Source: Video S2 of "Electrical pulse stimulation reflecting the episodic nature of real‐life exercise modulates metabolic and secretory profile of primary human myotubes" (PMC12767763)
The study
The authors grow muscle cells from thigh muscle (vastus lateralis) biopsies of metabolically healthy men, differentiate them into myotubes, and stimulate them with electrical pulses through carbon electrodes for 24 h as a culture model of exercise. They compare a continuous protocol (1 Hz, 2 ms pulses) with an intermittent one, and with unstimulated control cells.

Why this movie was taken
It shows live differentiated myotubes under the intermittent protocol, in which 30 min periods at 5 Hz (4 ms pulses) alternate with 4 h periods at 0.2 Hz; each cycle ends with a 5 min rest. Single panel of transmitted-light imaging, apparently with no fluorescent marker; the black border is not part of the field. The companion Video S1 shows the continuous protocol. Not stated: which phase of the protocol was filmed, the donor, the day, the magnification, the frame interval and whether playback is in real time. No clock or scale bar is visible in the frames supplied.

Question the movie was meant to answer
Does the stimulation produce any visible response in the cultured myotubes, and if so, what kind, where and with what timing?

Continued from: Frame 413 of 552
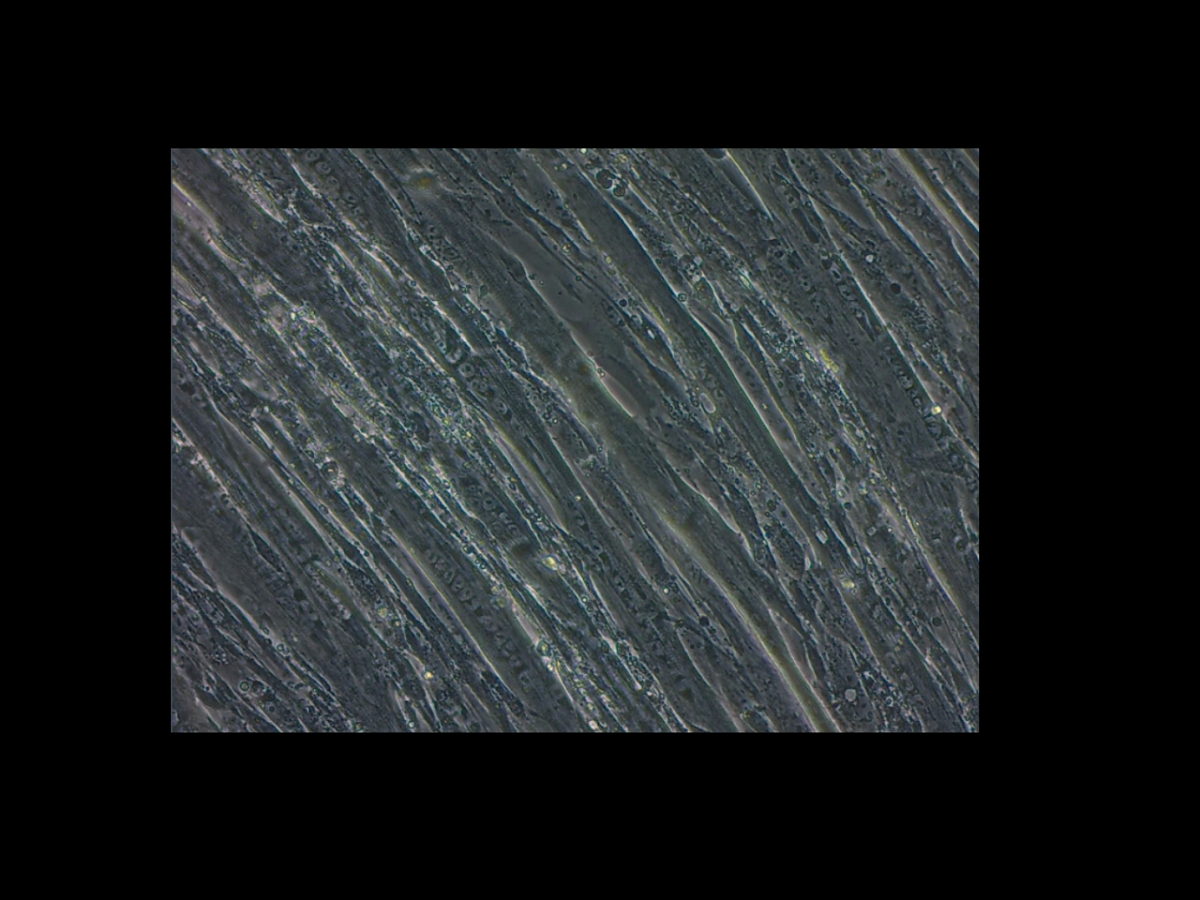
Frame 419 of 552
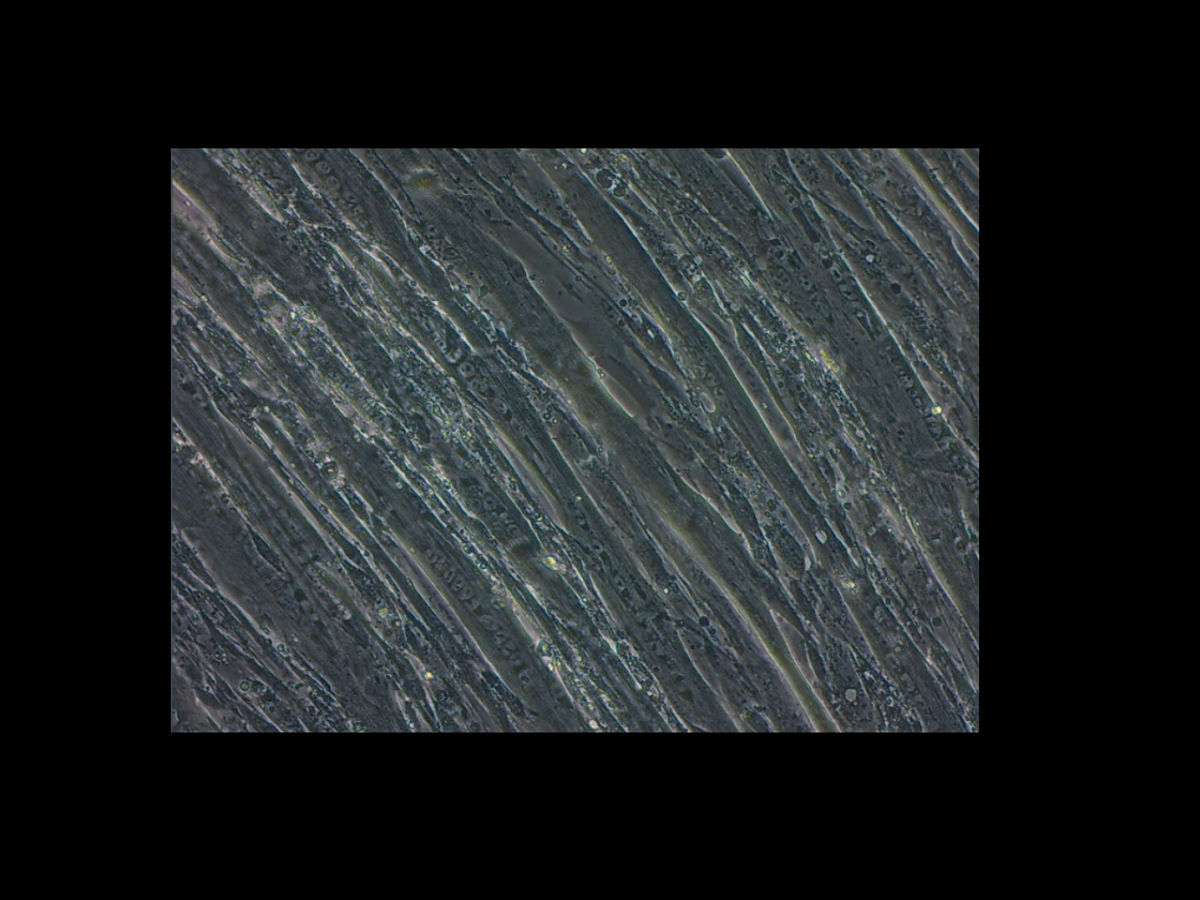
The myotubes are in the later part of relaxing from their third twitch, and lengthening continues through the interval. The central myotube's fast part goes from about 40% to about 15% of its full displacement, and the second broad myotube and the crowded bundle recover in step with it. No new shortening begins. The dark internal patch moves back with the central cell to its resting place, so it behaves as a fixed part of the cell.

At the inferred 30 frames per second, the interval covers about 0.4 to 0.6 s after the twitch began. The return is already slowing, which suggests that most calcium is back in the sarcoplasmic reticulum and few cross-bridges remain attached, while the cytoskeleton and adhesions finish restoring length. A lingering calcium tail could slow it in the same way. Nothing suggests a delayed contraction spreading from cell to cell: all responding myotubes started together and are settling together.

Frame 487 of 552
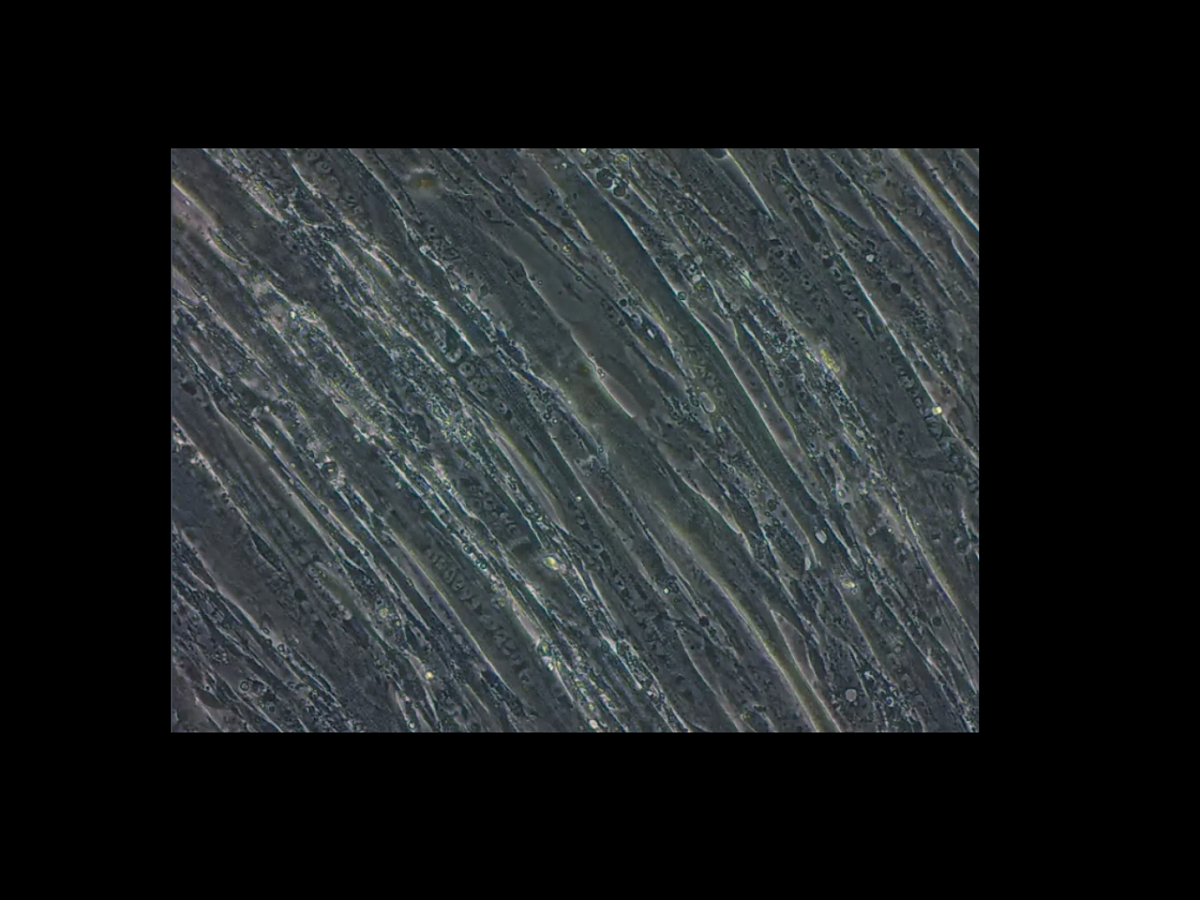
The myotubes complete their third relaxation and return to rest, and none shortens again during this interval. The last 15% or so of the central myotube's displacement fades over the first second or two, leaving its contour in register with the neighbour's lens-shaped margin. The second broad myotube also ends where it began. Three twitches have left no build-up of shortening, as expected if SERCA clears the calcium from each pulse well before the next.

In the crowded myotubes, borders and closely packed nuclei settle the last fraction of their own smaller displacement and then stay in place; their texture softens at the end without movement, which looks like image encoding. These myotubes lie almost parallel to the central one and presumably experience a similar field, so field direction alone is unlikely to explain why they move less. Less mature sarcomeres or calcium release, a higher threshold, firmer anchoring or purely passive tugging are more plausible, but cannot be separated here.

At the inferred 30 frames per second, the quiet reaches about 2.9 s after the third twitch began; a fourth is due near frame 551.

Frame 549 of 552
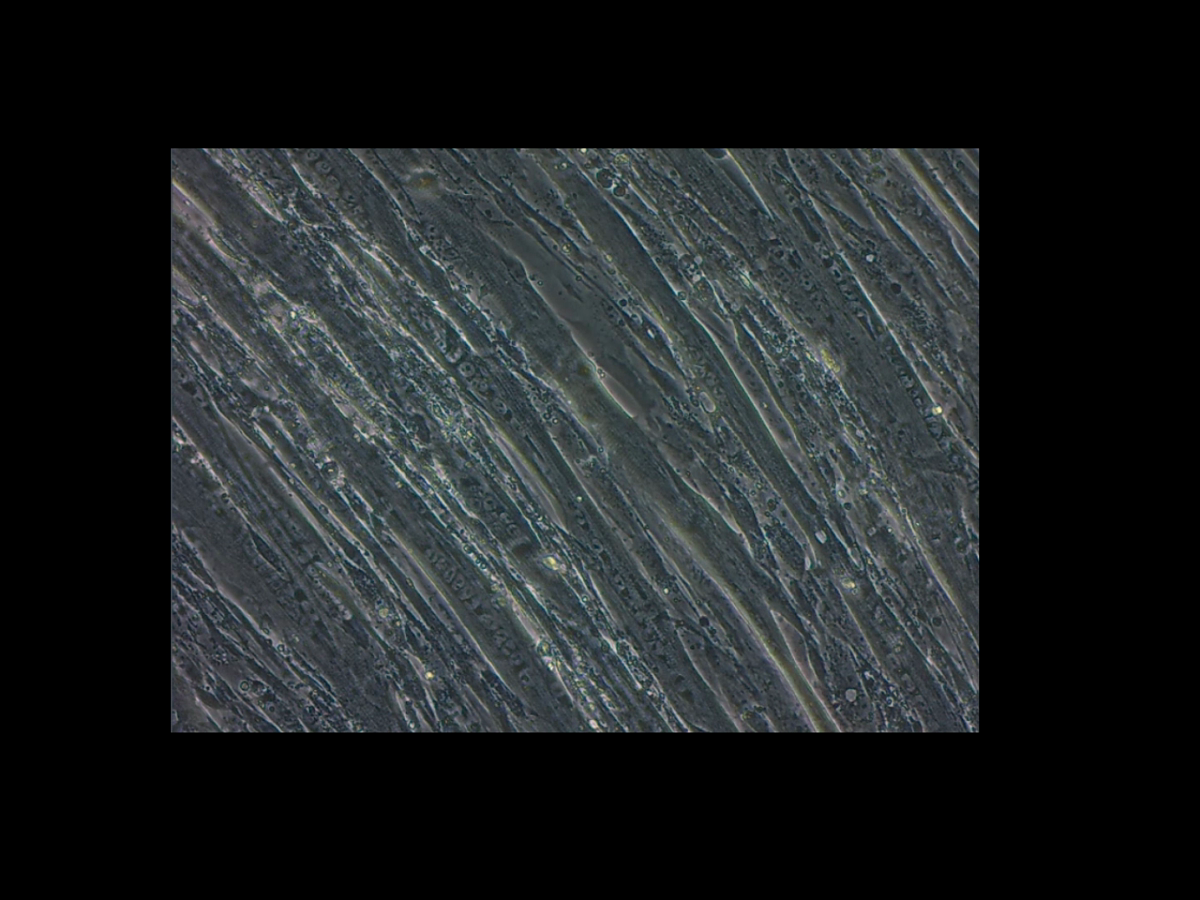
The myotubes stay at rest to the end of this interval, and the fourth twitch has not begun. The central myotube keeps its alignment with its neighbour's lens-shaped margin. In the crowded myotubes to one side, the closely packed nuclei, slender borders and attached granules hold their places while only fine texture varies, so no late or independent contraction appears there.

At the inferred 30 frames per second, about 4.9 s has passed since the third twitch began. This is the third gap of this length with no extra twitch seen, although a very brief one could be missed. A myotube firing on its own rhythm would probably vary more, so the silence suggests that its resting membrane stays below threshold and calcium stays in the sarcoplasmic reticulum until a pulse arrives. At such a low rate, the myotube probably spends most of each cycle relaxed, with its calcium stores refilled. A step at frame 551 would make the fourth in the series.

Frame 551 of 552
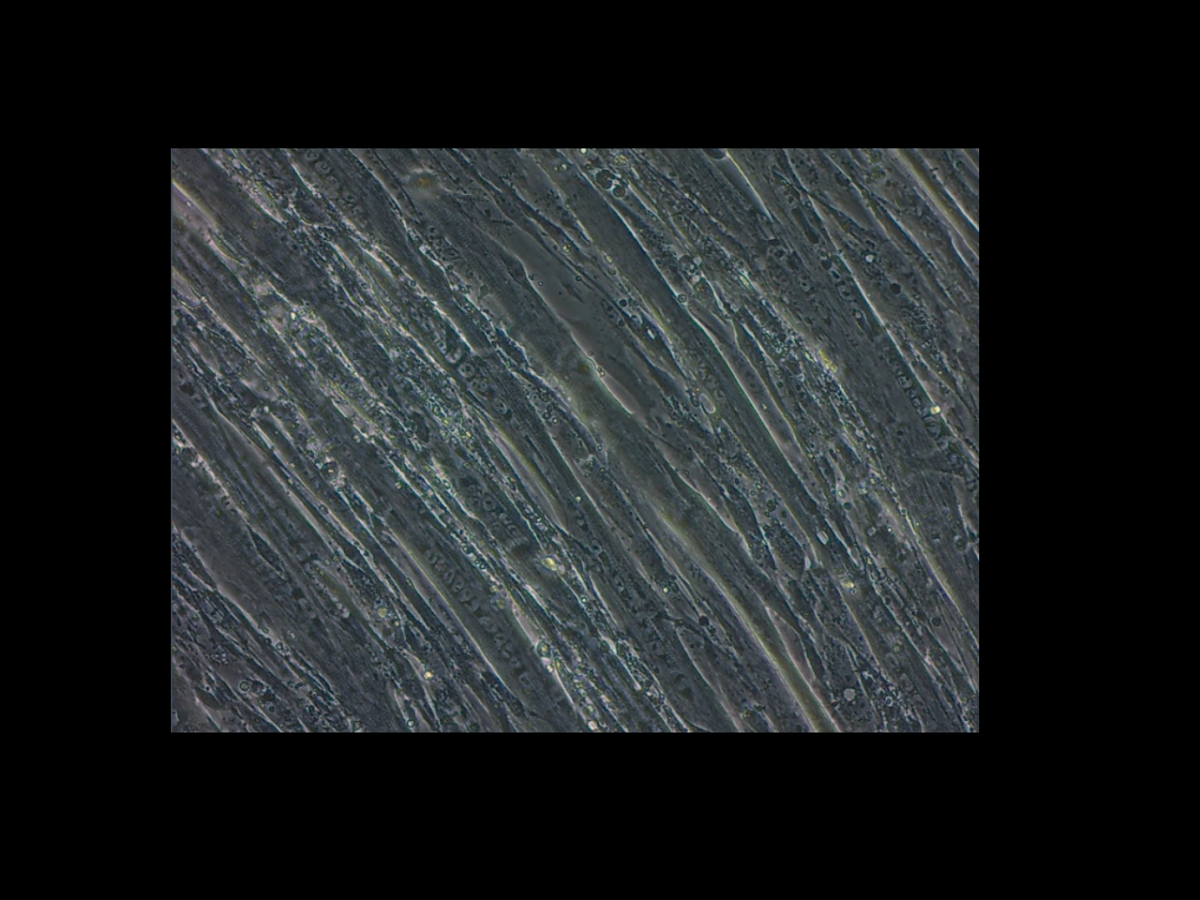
The myotubes twitch for a fourth time, 150 frames after the third twitch, as the 0.2 Hz reading predicted. They are still through frame 550; in the next frame the central myotube's dark internal patch and adjoining contour step along the cell axis toward the neighbour's lens-shaped margin, whose tip moves slightly with them, while granules just beside it stay put. The second broad myotube shifts with it, and part of the crowded bundle moves the opposite way, repeating the earlier pattern. Image encoding would not displace separate cells in opposite directions.

Four onsets at 5 s spacing (at the inferred 30 frames per second), shared by several myotubes, make a spontaneous rhythm very unlikely, although the pulses themselves are not shown. Each pulse probably triggers one release of calcium and one round of cross-bridge pulling. The fourth movement is within about 3% of the first on average, so there is no fatigue or potentiation over four responses. The movie ends before this twitch can relax. The response involves several myotubes; which of the less mobile cells contract weakly and which are merely tugged is unresolved.

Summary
These multinucleated human myotubes have no nerve, so an external field must depolarize them. In muscle, Cav1.1 then opens RyR1, released calcium lets actin and myosin shorten the sarcomeres, and SERCA restores rest; none of these steps is visible directly. The sheet is quiet until frame 100. At frames 101, 251, 401 and 551 several myotubes then shorten together within one frame. At an inferred 30 frames per second, these onsets come at about 3.3, 8.3, 13.3 and 18.3 s. The broad central myotube moves most, a second broad myotube draws its ends together, and part of the crowded bundle moves the opposite way; nearly half of the field shifts measurably, while other cells barely move. Each of the first three shortenings holds for about 0.2 s, is half undone by about 0.37 s, is about 80% undone by 0.5 s, and fades over the next 1–2 s. The cells return to their resting positions, with no retraction, detachment or accumulated shortening. The last twitch is cut off by the movie's end.

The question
Yes, there is a visible response: brief, synchronous twitches of several myotubes, with cells beside them partly tugged. The onsets are 150 frames apart, or 5 s if playback is real time at 30 frames per second, matching the 0.2 Hz phase. The companion movie of the 1 Hz protocol shows movement about every 28 frames, close to the expected fivefold difference, which supports both real-time playback and pacing. The gaps contain no other step, so 5 Hz was not filmed. Image encoding is not the cause: its periodic refreshes fall at other frames and displace nothing, whereas the twitches move neighbouring cells in opposite directions. Neither pulses nor true frame rate is shown, and no unstimulated culture is included, so causation is strongly supported but not proven.

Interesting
First, the response is uneven but highly reproducible: the same regions move in the same directions each time, and the average size stays within about 4% over four twitches. I am confident of this pattern, less of its cause, which could be excitability, calcium release, sarcomere maturity or anchoring. Calcium imaging during pulses, then α-actinin staining of the same cells, would separate failed release from failed shortening.

Second, half-relaxation takes longer than the 0.2 s between 5 Hz pulses, so the same myotubes would probably hold a partly fused contraction in the 5 Hz phase and separate twitches at 0.2 Hz. Other work also describes slower contraction and fusion at lower frequencies in human myotubes than in adult fibres (PMC4545874). This is a prediction; filming the 5 Hz phase would test it.

Third, cells next to strong responders, including the neighbour's lens-shaped margin, move less and may be mechanically loaded without contracting. I am confident of the movement, less of passive pulling. Calcium imaging with traction-force microscopy could distinguish tugging from weak contraction. The slow tail of each relaxation raises a related question, whether lingering calcium or viscoelastic recoil sets its pace; a SERCA inhibitor should slow only the first.

